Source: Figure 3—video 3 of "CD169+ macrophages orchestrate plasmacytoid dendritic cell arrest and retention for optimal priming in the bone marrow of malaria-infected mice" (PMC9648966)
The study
The authors use intravital two-photon microscopy of the tibial bone marrow of living, anaesthetised mice to follow plasmacytoid dendritic cells (pDCs) and CD169+ macrophages (MP) during blood-stage infection with the malaria parasite Plasmodium yoelii YM (Py YM).

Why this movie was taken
To look at the role of the RNA sensor TLR7 within pDCs themselves. Sublethally irradiated wild-type mice received bone marrow from PTCRA-EGFP reporter donors that were wild-type (left) or lacked TLR7 (Tlr7-/y, right); about 30% of blood-forming-derived cells come from the donor. (The printed right label, "pTCRA-GFP > Tlr7-/y", could be read as a Tlr7-/y recipient; the caption and text describe a Tlr7-/y donor.) Both mice were infected 36 h earlier. Green: EGFP, donor pDCs. Red: CD169+ MP, labelled by anti-CD169-PE injected 16 h before imaging. Yellow is where both channels have signal; it is not a separate marker. Stacks use 5 µm slices over 50 µm. Each panel has its own clock, running about 45–47 min. Scale bars 50 µm.

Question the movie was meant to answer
How do pDCs with and without TLR7 behave in infected marrow, including relative to the CD169+ MP?

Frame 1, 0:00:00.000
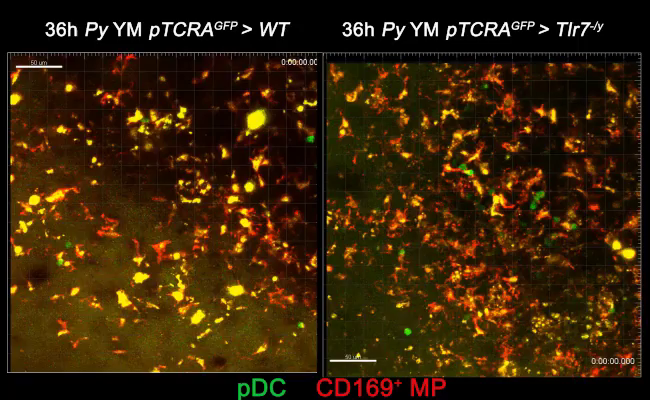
The system is living tibial marrow early in malaria infection, where pDCs share the tissue with a meshwork of resident CD169+ macrophages. From other work, pDCs in uninfected marrow survey and touch macrophages only briefly, but after Py YM infection most arrest and cluster with them; TLR7–MyD88 sensing inside the pDC is needed to switch on interferon-β, and CD169+ macrophages prime that response (PMC5085251). In these mixed chimeras only donor pDCs carry EGFP. On the knockout side, the EGFP pDCs lack TLR7 but sit among mostly TLR7-sufficient blood cells, so a failure to arrest would point to sensing within the pDC or other donor cells, rather than to a marrow-wide loss of interferon.

At 36 h, the macrophages in both mice spread branched processes through the tissue, more densely in the Tlr7-/y-donor field, which may reflect the region chosen or unequal macrophage loss. EGFP-only pDCs are small and rounded: a handful in the wild-type-donor field, one lying against a macrophage and one by a macrophage process at the field edge, and roughly a dozen in the Tlr7-/y-donor field, several grouped among macrophages. The many bodies bright in both channels are ambiguous: autofluorescence, bleed-through, engulfed material or pDC–macrophage overlap in depth could each produce them, so I would not count them as pDCs. One frame shows proximity, and cannot yet tell stable contact from passing encounters.

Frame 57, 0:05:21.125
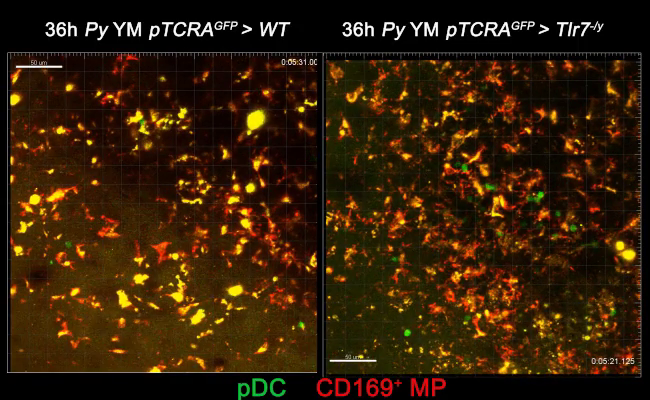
Donor pDCs crawl at very different speeds through a macrophage network that holds its position, as expected of resident cells. On the Tlr7-/y-donor side, one of two neighbouring pDCs leaves and travels about 25 µm beside macrophage processes in about 5 min (near 5 µm/min) while its partner barely moves. A dimmer, drawn-out pDC goes further and faster, about 45 µm (8–9 µm/min), its stretched shape fitting active amoeboid, probably actomyosin-driven, crawling. Other pDCs linger: a nearby group shifts and tightens without dispersing, and an isolated cell stays put. TLR7 is therefore not needed for crawling, nor does its loss set every pDC moving.

The wild-type-donor side is quieter but not frozen. A pDC at the field edge leaves the macrophage process beside it and crawls about 17 µm in 3 min (5–6 µm/min), then dims and is almost gone by 5 min, probably leaving the imaged volume. Another slips about 10 µm off the macrophage it was lying against and stops there. The remaining three or so reshape in place. That fits more restrained wild-type pDCs, but early infection has not arrested all of them, and with so few cells a local difference in niche or depth could explain the contrast.

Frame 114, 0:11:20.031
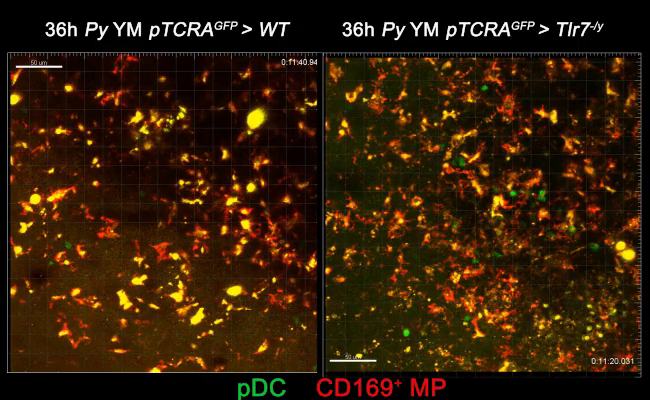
Donor pDCs of both genotypes keep a mixed behaviour, with some parked and some moving, while the CD169+ macrophages hold their places. On the Tlr7-/y-donor side, an isolated pDC and the close pair beside a branched macrophage stay nearly put. The pDC that left that pair earlier keeps going: it stretches along the top of a thick-bodied macrophage, dims for about a minute, and is probably the same cell that rounds up bright about 25 µm further on (near 5 µm/min), having brushed past the macrophage without staying. The fast, drawn-out pDC reaches the large dual-signal bodies and pauses there. A parked pDC in the upper marrow dims and then brightens again at the same spot, so brightness alone does not mean arrival or departure. This is ordinary stop-and-go crawling without TLR7.

On the wild-type-donor side, one pDC has stayed beside the same macrophages for about 11 min, and the one that slipped off its macrophage stays parked about 10 µm away. An edge cell shifts by about 5 µm and dims. The pDC within a macrophage cluster fades, so it has left, changed depth or become masked. Wild-type pDCs look more confined now that the one clear crawler has gone from view.

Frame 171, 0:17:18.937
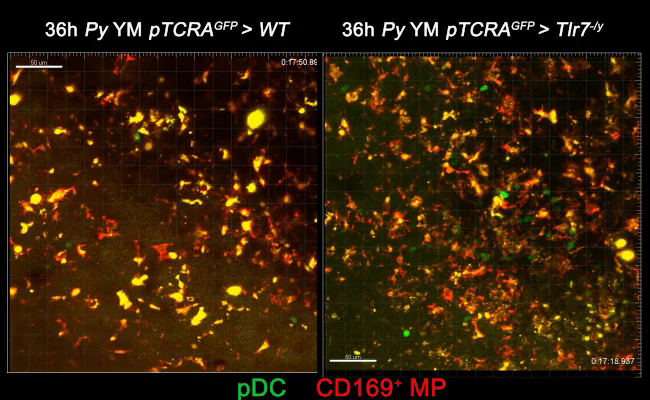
Without TLR7, donor pDCs still switch between pausing and crawling, and one now moves up against a macrophage. On the Tlr7-/y-donor side, the bright central pDC hovers until about 14–15 min, then turns back and advances roughly 15 µm in about 3 min (about 5 µm/min) to the edge of the thick-bodied CD169+ macrophage it had probably brushed past earlier. It could be returning for contact or passing again, since signalling is not visible here. Below the centre, a fainter pDC crawls about 35 µm through the macrophage network between about 12 and 16 min, reaching 9–10 µm/min, and a neighbour covers about 20 µm. The pDC near the large dual-signal bodies reverses and moves about 25 µm back the way it came. The pair beside the branched macrophage fades late, so at least some pDCs are probably changing depth, while the isolated pDC stays parked, now for 17 min.

On the wild-type-donor side, a pDC emerges just below the upper macrophage cluster, about 18 µm from where one faded earlier. It may be the same cell after a short move out of view, but identity cannot be traced. The pDC beside its macrophages remains in place though dimmer, extending that single long association to about 17 min.

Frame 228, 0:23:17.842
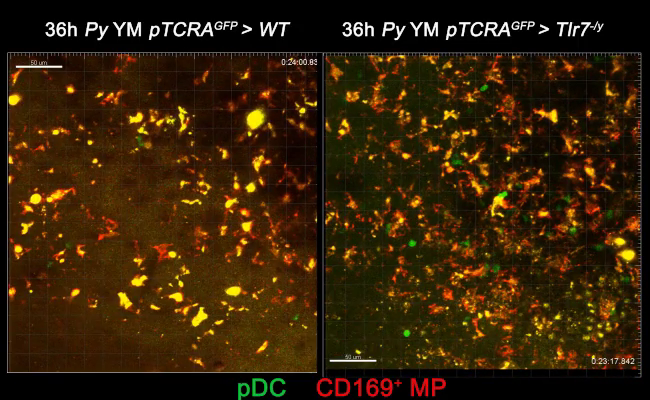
The Tlr7-/y-donor pDC that reached the thick-bodied CD169+ macrophage has stayed there for all 6 min, flattening slightly along its edge, so a passing encounter now looks unlikely. Losing TLR7 therefore does not prevent a pDC from lingering at a macrophage; whether signals pass between them is not visible. Other TLR7-deficient pDCs crawl. Two faint ones come into view in the upper marrow and each covers about 30–35 µm in 4–5 min, peaking at 8–10 µm/min, one skirting a macrophage before it fades. The pDC near the large dual-signal bodies turns again and shuttles about 25–30 µm back towards them, as if surveying a fixed beat. Another brightens at around 20 min and shifts only about 8 µm, and the isolated pDC is still parked after 23 min.

On the wild-type-donor side, the pDC below the upper macrophage cluster repeatedly rounds and elongates but shifts only about 5 µm. It is alive and probing rather than migrating. The pDC beside its macrophages also stays, now for about 24 min. Macrophage signal over the lower part of this field is meanwhile fading, probably through a change of depth, which makes dim pDCs there harder to judge. Prolonged residence near macrophages thus occurs with both genotypes; overall movement looks greater without TLR7.

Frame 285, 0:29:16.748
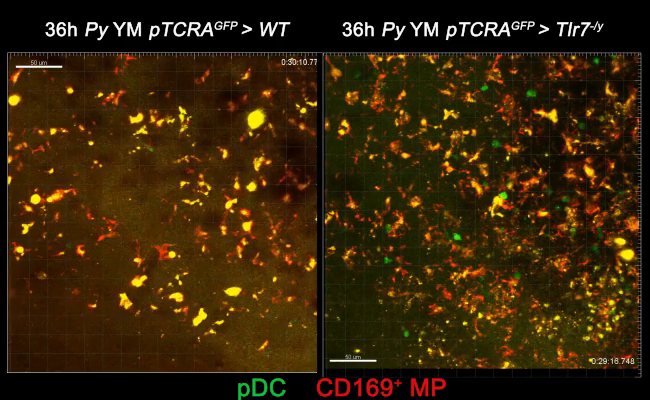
Contact and roaming coexist among TLR7-deficient donor pDCs. The one at the thick-bodied CD169+ macrophage goes from flattened to rounder without detaching, extending its stay to about 12 min, so it is still reshaping while held there, perhaps by adhesion or local chemokine. Below it, two adjacent pDCs separate to roughly 40 µm; one crawls about 25–30 µm through the macrophage network, reaching about 8 µm/min, while the other fades, probably into another depth. The pDC that had brightened nearby now crawls about 30 µm away, and another stretches and becomes compact again while advancing only about 10 µm, as expected of stop-and-go amoeboid crawling. Two pDCs come into view among macrophages higher in the field, and one of them moves about 20–25 µm within 3 min. The isolated pDC stays put but dims.

On the wild-type-donor side, the pDC below the macrophage cluster moves about 15 µm and dims, so it is slow rather than fixed. The edge pDC is dimmer but still lies against a small dual-signal body, and the pDC beside its macrophages is faint but in place, so that association now reaches about 30 min. The macrophages around them keep fading over the lower field, so wild-type pDCs are being seen less well here, which weakens the motility comparison.

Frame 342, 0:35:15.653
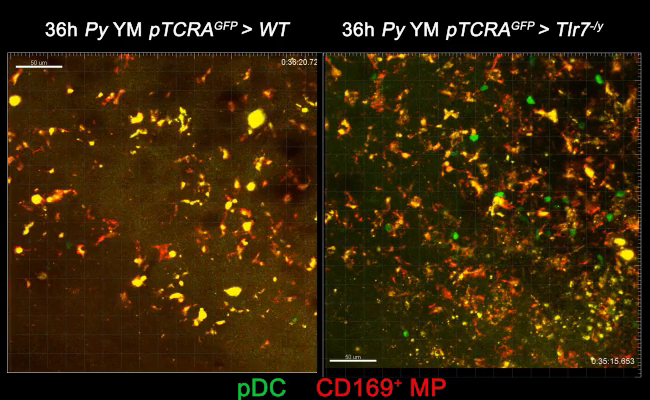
TLR7-deficient donor pDCs remain active, combining a lasting macrophage association with crawling nearby. The pDC at the thick-bodied CD169+ macrophage flattens again along its edge without leaving, extending its stay to about 18 min. Above it, another brightens and curves through the macrophage network, ending about 25 µm from its start after a path of roughly 30 µm (about 5 µm/min). Higher still, a pDC briefly stretches into a streak and then recompacts with little net progress, as if probing a tight path. Several pDCs become clear near the far edge, one of them crawling about 18 µm in from outside the field, while one beside the large dual-signal bodies elongates, then fades; movement in depth probably contributes. The isolated pDC is clear again in place after 35 min, so its earlier dimming did not mean departure.

On the wild-type-donor side, the pDC below the macrophage cluster draws out into a thin, faint streak roughly 20 µm long but does not travel, so it is probing rather than migrating. The edge pDC and the one beside its macrophages are also still in place. Macrophage signal in the lower field is now a small fraction of what it was, probably through a depth shift with some bleaching, so faint wild-type pDCs could be missed.

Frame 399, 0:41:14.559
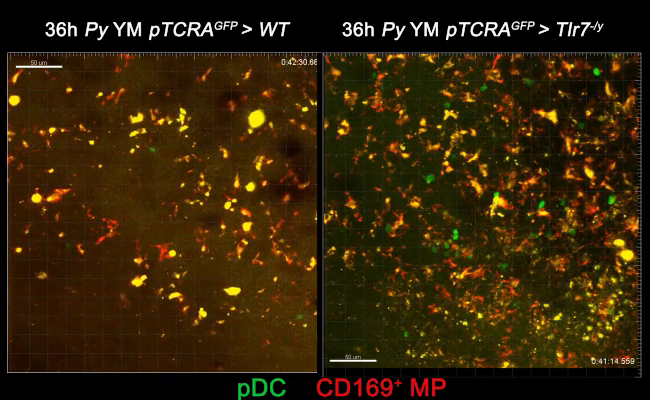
A TLR7-deficient donor pDC makes the longest run so far, so TLR7 is not required for sustained, directional crawling. The pDC in the central upper marrow first stretches, then passes between stationary CD169+ macrophages, covering about 65 µm in 6 min (near 11 µm/min). Other TLR7-deficient pDCs have touched 8–10 µm/min in shorter bursts, so what stands out is that this one keeps going. It passes macrophages without settling, probably by actomyosin-driven squeezing. Meanwhile, the pDC at the thick-bodied macrophage draws out, then rounds up again still attached or closely apposed, now for about 24 min, and the isolated pDC is still parked. Another near the large dual-signal bodies creeps about 15–20 µm, mostly late, and one below the centre crawls about 30 µm.

On the wild-type-donor side, the pDC below the upper macrophage cluster pulls its thin streak back into a compact body at the same spot, so it had stretched and dimmed without leaving. A second faint pDC stays beside its small macrophage throughout, and the edge pDC elongates within a few micrometres. The wild-type pDCs still look restrained, though few and faint.

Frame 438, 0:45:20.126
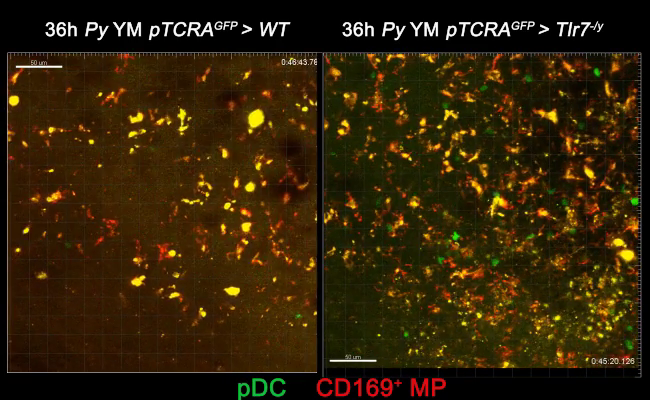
The movie closes with TLR7-deficient donor pDCs still crawling through a stationary CD169+ macrophage network, while the few visible wild-type pDCs stay confined. On the Tlr7-/y-donor side, the long-running pDC goes on for about 25 µm more before fading at about 45 min, one near the large dual-signal bodies moves about 25 µm in 4 min (near 6 µm/min), and another in the central marrow covers roughly 15 µm. Two close central pDCs become one bright, irregular body, which could be overlap or one leaving focus. The pDC at the thick-bodied macrophage almost disappears after about 42 min, with only a faint signal back at that spot at the end. Its association is therefore firm for about 25 min and only possible beyond that.

On the wild-type-donor side, the pDC below the upper macrophage cluster reshapes almost in place and dims only at the very end; the one beside the small macrophage and another near the tissue edge also stay put.

Together, these fields suggest that TLR7 in donor cells, probably within pDCs, helps arrest pDCs during infection, perhaps through activation-induced adhesion or altered chemokine responses. Persistent contacts without TLR7 argue against an absolute requirement, and one mouse per genotype with few wild-type cells cannot settle it.

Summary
Donor pDCs move by amoeboid crawling through a largely stationary network of CD169+ macrophages. From other work, pDCs survey uninfected marrow but mostly arrest beside these macrophages after Py YM infection, and TLR7 inside pDCs is needed for interferon-β expression (PMC5085251); this movie shows movement and proximity, not signalling.

Without TLR7, donor pDCs behave in two ways. Some crawl stop-and-go, commonly at 4–6 µm/min with bursts of 8–10 µm/min from the first minutes, and one runs about 65 µm between 35 and 41 min (near 11 µm/min) and on until about 44 min. One shuttles back and forth along the same 25–30 µm path. Others stay: an isolated pDC remains parked throughout. One pDC leaves a pair, probably brushes past a thick-bodied macrophage, returns by about 17 min and reshapes against it until about 42 min, with only faint signal there later.

The few wild-type donor pDCs mostly reshape or shift by several micrometres, up to about 15 µm in 6 min. There are early exceptions: one crawls about 17 µm in the first 3 min before fading, and another slips about 10 µm off its macrophage. One stays beside the same macrophages for the whole movie. Several pDCs on both sides appear or fade, probably partly by changing depth.

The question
The movie answers partly. TLR7-deficient donor pDCs move more overall, in every interval and most clearly between 35 and 44 min, while the wild-type pDCs that remain in view stay confined through 46 min. In the study's companion movies, wild-type pDCs crawl widely in uninfected marrow and are mostly confined after infection, so the TLR7-deficient cells here look closer to the uninfected state. This fits TLR7 in donor cells, probably pDCs, promoting arrest during infection. Both genotypes linger near macrophages (one wild-type, 0–46 min; TLR7-deficient, one 17–42 min and one 0–45 min), so TLR7 is not absolutely required for lasting proximity. Whether its loss makes contacts shorter or rarer is unresolved. One field per genotype, few wild-type pDCs, depth changes and a wild-type field whose macrophage signal fades much more limit the conclusion; interferon production is not visible.

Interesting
1. TLR7-deficient pDCs split into roaming and parked cells; besides the isolated one, two others hold within about 5 µm from 0 to 45 min, one of them next to a macrophage. Local niches or different activation states could explain this. I am sure of the split, unsure of the cause. Tracking with an interferon reporter and CXCR4 or integrin blockade would test it.

2. One TLR7-deficient pDC probably passes a macrophage at about 7 min, turns round about 20 µm beyond it, and then reshapes against it for about 25 min. It could be attraction back to that macrophage, adhesion, TLR7-independent exchange or a tight space. Confidence is good for apposition, moderate that it is the same cell throughout, low for function. Calcium reporters, integrin blockade and three-dimensional contact analysis would help.

3. Macrophage signal changes during imaging. In the wild-type-donor field it fades across the lower corner from about 17 min, to under a fifth by 45 min; in the lower Tlr7-/y-donor field, small rounded dual-signal bodies roughly double from about 23 min. Other work reports loss of CD169+ macrophages between 24 and 36 h, with rounder survivors and debris (PMC5085251), but a tissue shift in depth or bleaching may suffice here; confidence in macrophage death is low. Spectral imaging, unlabelled controls, a death dye and drift-corrected stacks would distinguish these.

